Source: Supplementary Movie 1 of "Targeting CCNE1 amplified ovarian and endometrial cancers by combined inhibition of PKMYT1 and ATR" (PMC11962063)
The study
The authors test drugs against two cell-cycle kinases, PKMYT1 (inhibitor RP-6306) and ATR (inhibitor RP-3500), singly and together, in human cells with normal or raised levels of cyclin E1 (CCNE1), and follow DNA replication and mitosis.

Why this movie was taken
It belongs to a live-imaging set comparing parental and CCNE1-overexpressing cells with and without drugs. This one shows parental ("WT") FT282-hTERT TP53 R175H cells, an immortalised human fallopian tube line; its legend lists no drug. Cells express a PCNA chromobody fused to TagRFP, shown in greyscale. It labels the replication protein PCNA; the authors use bright PCNA puncta in the nucleus as a marker of active DNA replication (S phase), and score nuclear envelope breakdown as entry into mitosis. Single panel, one field, confocal, 20x objective, one image every 10 min for 47 h. No clock or scale bar is visible; acquisition was 1.244 µm per pixel, but the movie may have been resized. Some frames are repeated.

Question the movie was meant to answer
In these cells without drug, how does the PCNA signal change over time, and how does the timing of mitosis relate to DNA replication?

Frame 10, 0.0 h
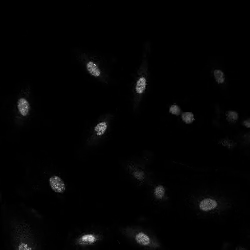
These are p53-mutant fallopian tube epithelial cells, and the chromobody lets us follow their endogenous PCNA. PCNA is the ring-shaped clamp that holds DNA polymerases on the template. It is loaded repeatedly at replication forks, so in S phase it gathers into puncta, which in other cells run from many fine foci early to fewer, coarser ones late. In G1 and G2 it is mostly unbound and the nucleus looks smooth. When the nuclear envelope breaks down, the nuclear pool should spill through the cell.

Normally ATR signalling and PKMYT1, alongside WEE1, restrain CDK1 until replication is finished. With normal cyclin E1 and no drug listed, this movie should give the baseline order: puncta, loss of puncta, then mitosis.

The population is sparse and appears unsynchronised. PCNA is concentrated in intact, mostly oval nuclei, with faint cytoplasmic signal tracing some elongated cell bodies. Several nuclei are grainy, and the two in the close-up have coarse bright patches, so they may be replicating; a single frame at this resolution cannot separate foci from PCNA excluded by nucleoli or dense chromatin. Two small, round, dimmer nuclei lie side by side, probably sisters from a recent division. No cell is clearly in mitosis.

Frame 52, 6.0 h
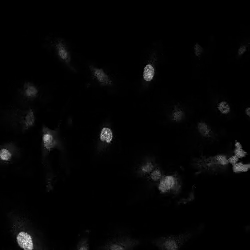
The cells are now showing the order expected without drug: replication ends, then mitosis. One cell goes through it best: its PCNA sharpens into puncta by 1 h, coarsens to a few bright foci on a dim nucleus by 2-3 h, which fits late-replicating heterochromatin, then turns smooth by about 3.7 h as the last clamps come off. At 6 h that cell has a compact nucleus and more cytoplasmic signal, but division is not resolved.

Mitosis is already common. The upper-left cell, left with one small focus at 0 h, is an even PCNA sphere by 1.3 h and splits by 1.9 h, so its puncta-free gap was only about 1.3 h. Two cells at the bottom edge round and divide by 1.9 h, a right-edge cell by 2.1 h, and a left and an upper-right cell by 2.8 h. Daughters start small and paired, then separate, spread and dim, probably because they share the PCNA pool, flatten and perhaps carry less PCNA in G1.

Two long-lived bright nuclei remain undivided, one with coarse patches, so they may be in long S phase. The bright lobed cells at the lower right and right edge were even spheres at 4.1-4.6 h and 5.4-5.6 h, so they are probably mitotic; their daughters are not yet resolved.

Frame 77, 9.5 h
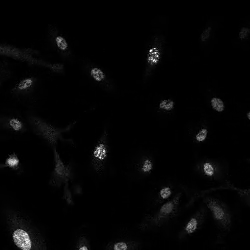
The cell that turned smooth by 3.7 h now completes the sequence. It is a sphere evenly filled with PCNA by 6.3 h, as expected after nuclear envelope breakdown, loses its round shape by 6.7 h, and by 7.8 h is respreading as dim cell bodies, probably two daughters. That puts roughly 2.5 h of puncta-free G2 between replication and mitosis. The daughters keep a weak, diffuse signal, probably because they are flat and little PCNA is present in early G1 to hold the small chromobody in the nucleus.

The lobed lower-right cell has divided: two nuclei lie side by side by 6.1 h and move apart into separate cells. The right-edge one flattens and spreads, which also fits leaving mitosis.

The two long-lived bright nuclei do not divide; their PCNA gathers into coarser, brighter foci by 9.5 h, supporting mid-to-late S phase. Several dim, blurred cells regain distinct, textured nuclei at staggered times, perhaps accumulating PCNA toward S phase, though flattening into the focal plane could contribute.

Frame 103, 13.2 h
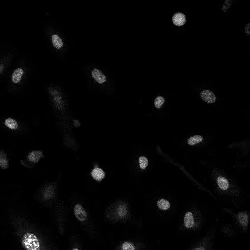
The two cells seen in mid-to-late S phase at 9.5 h have finished replicating and reached mitosis almost together, repeating the baseline order. Their PCNA thins to a few large foci, and the upper cell is smooth by 11.1 h and the central one by 11.4 h, as expected once the last clamps unload. By 13.2 h both are rounded, with PCNA filling one cell evenly, as after envelope breakdown; the other keeps a short trailing process. That gives about 2 h of G2 in each, consistent with CDK1 being held back until replication ends, though the movie does not show the kinases.

The bright cell at the left was mitotic: it splits by 10.1 h, and its daughters separate and spread with diffuse PCNA.

The very large nucleus shifts from fine texture to coarse, bright foci, so it is probably moving deeper into S phase; its size suggests extra DNA, unmeasured here. Most other nuclei change little, some becoming slightly smoother, without a clear S-phase transition.

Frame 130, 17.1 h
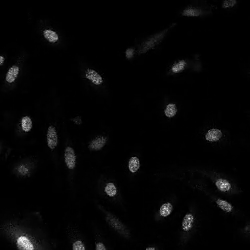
Both rounded cells now leave mitosis, closing the sequence of puncta, smooth nucleus, then division. The more central one has split by 13.8 h, and its daughters respread within about 40 min, dim and diffuse. The upper cell breaks up into dim, spreading bodies by 14.5 h, probably daughters, though a small separate piece leaves its outcome unclear. One central daughter regains a recognisable nucleus by about 15.8-16.4 h while its sister stays a faint, elongated body, so siblings rebuild nuclear PCNA or flatten into focus at different speeds.

Three older dim cells also regain distinct nuclei, without convincing puncta, which fits progress through G1.

Meanwhile two cells finish replicating. PCNA in an oval nucleus at the right gathers into a few bright foci at 14.5-15.8 h, then is smooth by 16.4 h. The very large nucleus goes from many coarse foci to a few big ones, then is smooth by 15.8 h, confirming late S phase. Neither has divided, as expected in G2. Several right-hand nuclei turn patchier, perhaps entering or advancing through S phase.

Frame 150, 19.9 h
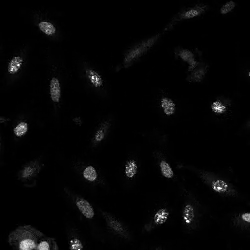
Two more cells, both followed from their last S-phase foci, enter and leave mitosis after a clear puncta-free gap. The very large cell, smooth since about 15.5 h, becomes a sphere filled evenly with PCNA by 18.2 h, giving roughly 2.7 h of G2. It stays round until 19.5 h, longer than the other dividing cells here, as might happen if extra chromosomes are slow to align. It pinches by 19.7 h, and by 19.8 h is two bright bodies joined by a narrow neck, so it is dividing; the field edge cuts them, so their unequal size may not be real. The upper-right cell that turned smooth by 16.4 h is a sphere by 18.7 h and splits by 18.9 h, its daughters dimming as they spread; its G2 was about 2.4 h.

Meanwhile many cells advance through S phase. In the central and right-hand nuclei, fine grain becomes discrete foci from about 18.1 h, and neighbours develop coarse, sometimes peripheral patches, probably as replication moves into heterochromatin. None of these punctate cells divides.

One migrating right-hand nucleus loses its earlier patchiness without forming coarse foci, so that texture was not reliable evidence of S phase.

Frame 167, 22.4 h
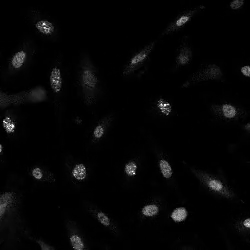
Several cells finish replicating here without being in step, and the earliest of them is already in mitosis. In the lower right, that cell's last PCNA foci vanish by about 20.7 h; its nucleus stays smooth and intact until 22.2 h, and at 22.4 h PCNA fills an even sphere, a G2 of about 1.7 h. Its neighbours turn smooth at about 20.9, 21.4 and 21.6 h and keep a nuclear PCNA pool, as expected in G2. By 22.4 h, an upper-left and a bottom-edge cell are nearly smooth.

The very large cell completes its split: the neck between its daughters is thin by 20.4 h, and the one left in view spreads around a single dim nucleus.

Others move the opposite way. The round nucleus in the close-up stays smooth until about 21.2 h, then becomes speckled with many fine foci, the clearest view yet of probable S-phase entry. Three others develop coarser, brighter foci, deeper in S phase.

Several dim cells, including the paired elongated ones, regain distinct nuclei, fitting G1. One upper-left nucleus still has foci at 21.8 h, then becomes dim, large and blurred by 22.2 h without rounding; loss of focus is likely, so I would not call it mitosis.

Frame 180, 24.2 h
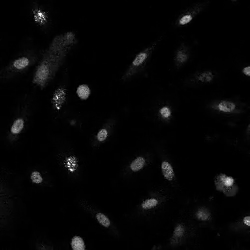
Cells are leaving replication and dividing in parallel, and the two states stay separate within each cell. The lower-right sphere splits by 22.6 h, and its daughters spread and dim. The elongated cell above it, smooth since 20.9 h, becomes an evenly filled sphere by 23.5 h, a G2 of about 2.6 h, and is lobed by 23.9 h; daughters are not yet resolved. The blurred upper-left cell stays in place as a dim, flattened body, then is a bright sphere by 24.1 h. It still had foci at 21.8 h, so mitosis came about 2 h after they disappeared. A bottom-edge cell, smooth since about 22.4 h, is also a sphere by 24.1 h.

Three cells finish S phase. The left and central nuclei keep coarse foci until 22.9 h, then turn nearly smooth by 23.6 h, while a lower-central nucleus loses its last focus by 23.2 h. This final clamp unloading takes well under an hour. None of these has clearly divided. Three other nuclei keep replicating, two with increasingly prominent foci, and none of them rounds.

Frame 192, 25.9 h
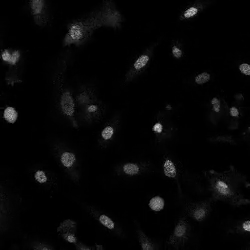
Replication is finishing in some cells while others, already puncta-free, divide. Three nuclei unload their last clamps: the upper-left one is smooth by 25.1 h and the left-central one by 25.4 h. In the close-up, scattered foci dwindle to a few large ones at 25.4 h, then one at 25.6 h and none by 25.9 h, leaving a smooth, dimmer nucleus. None of the three rounds up.

The spheres formed from the blurred upper-left cell and the bottom-edge cell both split by 24.4 h, and their daughters flatten and dim. An upper-left and a right-hand cell, smooth since about 22.4 and 21.4 h, become even spheres by 25.1 and 24.9 h and divide by 25.6 and 25.2 h, so their G2 lasted about 2.7 and 3.5 h. Two more puncta-free cells round: a left one by 25.8 h, about 2.4 h after its foci vanished, and a lower one by 25.2 h. The lower one had lost its foci by 21.6 h, making its G2 about 3.6 h; the lower-central neighbour that lost its last focus by 23.2 h stays in interphase.

The lobed right-hand cell respreads around one bright, irregular nucleus, so two daughters remain unproven. The large pale cell's nucleus becomes grainy, perhaps early S phase, though focus could explain it.

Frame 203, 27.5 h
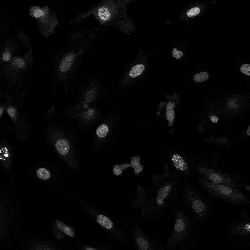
Several puncta-free cells divide while replicating cells stay in interphase, so the baseline order holds. In the close-up, a cell keeps a smooth, intact nucleus until 26.8 h, becomes an evenly filled sphere by 26.9 h, and by 27.5 h has split into two dim bodies joined by a thin bridge, probably cytoplasm still linking the daughters. It is the lower-central cell that lost its last focus by 23.2 h, so its G2 lasted about 3.7 h. The compact cell with a trailing process is the central one that turned smooth at about the same time; it rounds at 26.8-26.9 h, also about 3.6 h later, and elongates by 27.2 h, with two daughters not resolved. The upper-left cell, smooth since about 24.9 h, is a sphere at the top edge by 26.5 h, a gap of only about 1.6 h. So cells at the same time and place can differ more than twofold. The lower sphere splits by 26.1 h and the left one by 26.3 h, and their progeny dim as they spread.

The lobed right-hand cell did divide: its bright centre resolves into two parallel spindle-shaped cells, each with its own nucleus.

The punctate nucleus beside the dividing central cell gains brighter, coarser foci without rounding, fitting progress through S phase. The large pale cell's nucleus stays grainy, modestly strengthening the case for replication there.

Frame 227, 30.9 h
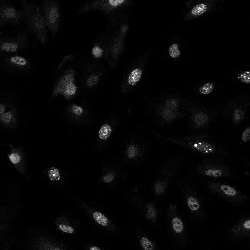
Cells are again leaving replication in interphase and dividing only with puncta-free nuclei. In the close-up, the left-edge cell cuts its coarse PCNA foci to a few by 28.1 h and is essentially smooth by 28.6 h, so its last clamps came off in about an hour. By 30.9 h it is compact but not clearly mitotic, as expected in G2. A neighbour, the left-central cell that has been smooth since about 25.3 h except for one or two small bright spots, contracts from 28.1 h, moves upward, is an even PCNA sphere at 29.3-29.5 h, turns lumpy by 29.6 h and partly respreads. It has passed into mitosis about 4 h after its foci vanished, the longest G2 so far; two daughters are not resolved.

Two other cells become even spheres: an upper-left one at 28.5 h, which splits by 28.8 h, and one above the neighbour at 28.8 h, which splits by 29.3 h. The second is probably the close-up cell that lost its last focus by 25.9 h, giving about 3 h. The bridged daughters separate, and each has a dim nucleus by 30.9 h.

Others go deeper into S phase: the right-central punctate nucleus now holds a few large foci, and the previously smooth lower-left and upper-right nuclei turn speckled from about 29.8 h. None of these rounds up.

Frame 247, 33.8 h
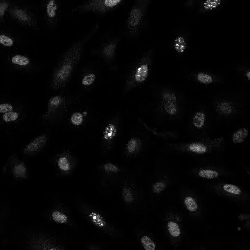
Replication ends in several interphase cells while the left-edge cell completes division. That cell, smooth since 28.6 h, is an evenly filled sphere at 31.3 h and splits by 31.9 h. A thin bridge joins its daughters at 32.3 h; they then separate, flatten and dim. That again gives about 2.5 h of G2.

The cell I left unresolved at 29.8 h probably did divide: its elongated body resolves into two separate cells by 32.3-32.8 h, the lower with a clear nucleus.

Four nuclei unload their last clamps without rounding. In the close-up, the lower one gathers PCNA into large, bright foci at 32.3 h, keeps only a trace at 32.8 h and is smooth by 33.3 h. The right-central nucleus is smooth by 31.9 h, the right-edge one by 32.8 h and the one to its left by 33.8 h.

Others go deeper into S phase: the central, lower-left and two upper-right nuclei develop coarser, brighter foci, and all stay in interphase. Several dim daughters regain distinct nuclei, fitting G1.

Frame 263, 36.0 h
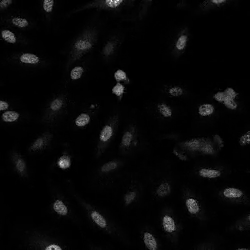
Replication and division are running side by side, and one cell goes from the end of one to the end of the other. The upper central cell still has bright PCNA foci at 33.8 h, is nearly smooth by 34.2 h, becomes an evenly filled sphere by 35.6 h and has split by 36.0 h. That leaves about 1.5 h of visible G2, near the short end here, so the order is fixed but the gap varies between cells.

Two other puncta-free cells divide. The right-central one, smooth since 31.9 h, rounds at 34.5 h, splits by 34.8 h and respreads dimly. The right-hand one rounds at 35.3 h and splits by 35.6 h; its trefoil at 36.0 h is probably two daughters touching a neighbour's nucleus, not a tripolar division.

The lower-left and upper-right nuclei lose their foci by 35.0 h, and the central one is nearly smooth by 36.0 h; none rounds. The right-edge nucleus becomes coarsely punctate. One compact, bright left-central cell has contracted since 34.5 h without dividing; its state is unclear.

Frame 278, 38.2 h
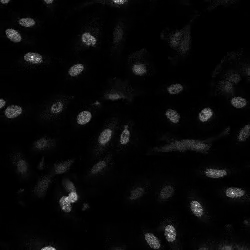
Three puncta-free cells divide here while replicating cells stay in interphase. The left-central cell whose state I left unclear was rounding for mitosis: PCNA fills it evenly by 36.2 h, it splits by 36.5 h, and its daughters stretch apart and dim by 37.7 h. It had been smooth since about 32.8 h, so its G2 lasted about 3.4 h. The elongated lower-left cell that lost its foci by 35.0 h rounds by 36.7 h, apparently pulled toward its neighbour as its long process retracts, and splits by 37.2 h. The upper-right cell that emptied at the same time is also a sphere at 36.7 h and is two lobes by 37.5 h. Both therefore took about 1.7 h, half as long as the left-central cell.

The trefoil resolves into an intact neighbouring nucleus and two dim spreading daughters, arguing against tripolar division.

The right-edge nucleus reduces its coarse foci to few by 37.5 h and is nearly smooth by 38.2 h, without rounding. Upper-left and lower-right nuclei gain bright foci, probably advancing in S phase. In the close-up, one dim nucleus narrows and becomes brighter and grainy; early S phase is possible, but changing shape or focus could explain it.

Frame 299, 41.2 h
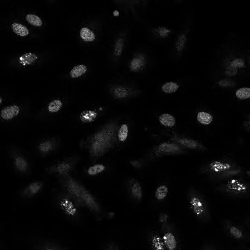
The cells divide at low frequency here while a larger group moves deep into S phase, still with no overlap. The central cell, followed in place since its last foci went at about 36.0 h, becomes an even PCNA sphere by 39.7 h, splits by 40.2 h, and its progeny are flat and dim by 40.6 h. Its G2 was about 3.7 h, among the longer ones here. Another cell divides at the right edge by 40.2 h, but its replication history is cut off.

Upper-left, lower-left and two lower-right nuclei gather PCNA into coarser, brighter foci, probably as replication reaches late heterochromatin; none rounds. A left-central nucleus goes from nearly smooth to large foci within 2-3 h, so fine early foci can probably be missed at this resolution, and smooth does not always mean outside S phase.

In the close-up, the long dim body resolves into two cells with separate nuclei, probably G1 sisters.

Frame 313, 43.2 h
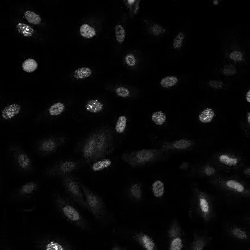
The cells that were deep in S phase now finish replicating almost as a group, and one goes straight on to mitosis. The upper-left nucleus drops from several large PCNA foci at 41.2 h to almost none at 41.4 h. Its cell then lengthens and contracts around a smooth nucleus, and by 43.2 h is an evenly bright sphere, probably after envelope breakdown. Its puncta-free G2 was therefore only about 1.7 h, near the short end here.

Five others unload their last clamps without rounding: two in the lower right by 41.9-42.2 h, the lower-left and bottom-edge cells by 42.2-42.4 h, and, in the close-up, the right-hand one by 42.9 h. The lowest close-up nucleus then becomes compact and bright, but is not yet clearly mitotic.

Replacements advance: one upper-left and two right-central nuclei become speckled, fitting S phase. The left-central nucleus instead goes from clumped to more scattered foci, so coarsening is not a strict clock; rotation or focus could contribute.

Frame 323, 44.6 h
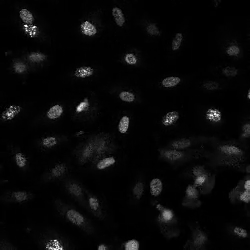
The cells that emptied their nuclei of PCNA foci are now dividing in a cluster, while replicating neighbours stay in interphase. The upper-left sphere splits by 43.6 h, and its daughters flatten and dim within about an hour. In the close-up, the compact cell's PCNA spills into its cytoplasm at 43.4 h, probably as the envelope breaks down; it is a sphere by 43.6 h and divided by 43.9 h, about 1.7 h after its foci went. A right-edge cell rounds by 43.9 h and is two-lobed by 44.6 h. A bottom cell is a sphere at 43.3-43.6 h and two-lobed by 43.7 h; one lobe then stays compact and bright while the other spreads, with small fragments beside them. A second bottom-edge cell is a sphere at 44.6 h.

The left-central nucleus loses its foci by 43.4 h and is small, bright and uneven by 44.2-44.6 h. This could be very early mitotic entry or dying, shrinking chromatin; without an even sphere or daughters, I would not call it an exception to the order.

Upper-left and two right-central nuclei gain coarser, brighter foci, probably advancing through S phase. None rounds up for division.

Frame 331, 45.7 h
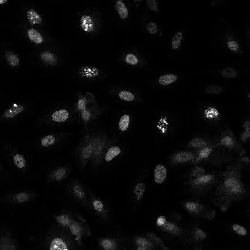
Three puncta-free cells divide here while others finish replicating in interphase. The left-central cell whose small, uneven nucleus I left open between mitosis and death was entering mitosis: PCNA fills an even sphere by 45.0 h, it splits by 45.3 h, and its daughters respread and dim. Its foci were gone by 43.4 h, so its G2 lasted only about 1.5 h. The lower-left smooth cell also rounds by 45.0 h and splits by 45.3 h, but it had emptied of foci by about 42.2 h, so its G2 was nearer 2.8 h. In the close-up, an elongated cell contracts by 45.0 h and has separated into two daughters by 45.6 h.

The upper-left nucleus drops from many PCNA foci to one or two at 45.0-45.3 h and is smooth by 45.6 h. The left-edge nucleus keeps one prominent focus, and the right-central one gathers PCNA into sharper foci on a darker nucleus, both fitting late S phase. None rounds.

Near the bottom, a compact bright body persists beside a dim cell; unequal daughters or a dying fragment remain possible.

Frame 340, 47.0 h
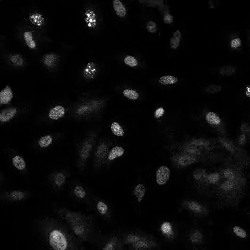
Four cells finish replicating here, and none clearly enters mitosis. In the close-up, the right-hand nucleus cuts its coarse PCNA foci to one or two by 46.1 h and is smooth by 46.6 h. The central one still has foci, many near its rim, at 46.3 h but none at 46.6 h, so its last clamps come off within about 20 min. The left-edge and large bottom nuclei also lose their final foci by about 46.3-46.6 h.

The central nucleus then becomes small and bright, but PCNA does not fill a sphere. Early mitotic preparation, folding or tilting are all possible, and the recording ends too soon to tell. Three upper-left nuclei keep bright foci and stay in interphase. The compact bottom body now looks like an oval nucleus, making a dying fragment less likely.

Across 47 h, no traceable cell clearly divided while punctate; mitosis followed foci loss by about 1.3-4 h. This fits CDK1 restraint until replication ends, though kinase activity was not seen.

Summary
These p53-mutant fallopian tube cells replicate their DNA, unload their replication clamps and then divide. In S phase, PCNA loaded at forks forms puncta that usually coarsen as replication reaches what is probably late heterochromatin. The puncta then vanish, often within an hour, leaving a smooth, intact nucleus in G2. At mitosis PCNA fills a rounded cell, as expected after envelope breakdown. Daughters respread dimly and recover distinct nuclei hours later.

One cell ran this sequence from 1 to 7.8 h, a pair from about 9.5 to 14.5 h, the left-edge cell from 27.5 to 32.3 h, and the upper-left cell from 41.2 to 43.6 h. The population stayed unsynchronised, although several neighbours finished S phase close together at 41.4-42.9 h. The field was sparse at 0 h and much fuller by 47.0 h, in keeping with about 40 or more mitoses in view. In other human cells, ongoing replication restrains CDK1 through checkpoint signalling (PMC6039720), and PKMYT1 inhibition sends cyclin E1-high cells of this same line into mitosis before replication is complete (PMC9046089). The order here fits that, but no kinase was measured or perturbed.

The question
PCNA cycles from diffuse to punctate and back to diffuse, spreads through the cell at mitosis, and returns to daughter nuclei. Mitosis follows the end of visible replication: in 28 cells followed from their last puncta to rounding, the gap was about 1.3-4.1 h, with a median of about 2.4 h, and none clearly divided while punctate. The best evidence is at 3.7-7.8 h, 9.5-13.8 h, 20.7-22.6 h, 23.2-27.5 h, 33.8-36.0 h and 41.2-43.6 h.

The movie answers the order clearly and this gap well, to within about 20 min. Fine early foci can be missed, so S-phase entry is less certain; few cells were followed through a whole cycle, and envelope breakdown was usually inferred from PCNA spread. Effects of the drugs or cyclin E1 need the companion movies.

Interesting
G2 length varied about threefold, even without drug and between neighbours. Cells that emptied of puncta at 22.4-25.3 h took from 1.6 to 4 h to reach mitosis. Cells may differ in CDK1 activation or in damage left over from replication. I am fairly confident of the spread, because most of these cells were followed without a break, but not of its cause. A CDK activity sensor and a 53BP1 reporter would test this.

One very large nucleus replicated, rounded by 18.2 h, stayed round for about 1.4 h, longer than the usual 0.2-0.9 h, and split into two bodies joined by a narrow neck by 19.8 h. Another large nucleus lost its foci near 46.5 h. Mutant p53 may let polyploid cells keep cycling, and extra chromosomes could lengthen mitosis. Large size, slow mitosis and the split are clear; extra DNA is a guess, and the field edge hides one daughter. Histone and membrane markers, DNA content and chromosome counts would tell.

Some sisters, such as the pair born by 13.8 h, recovered nuclear PCNA at different speeds. They may inherit unequal PCNA, damage or CDK2 activity, and so leave G1 at different times. My confidence is low because flattening into focus could look the same. Z-stacks of endogenously tagged PCNA with a CDK2 sensor, followed to S-phase entry in sister pairs, would separate these.

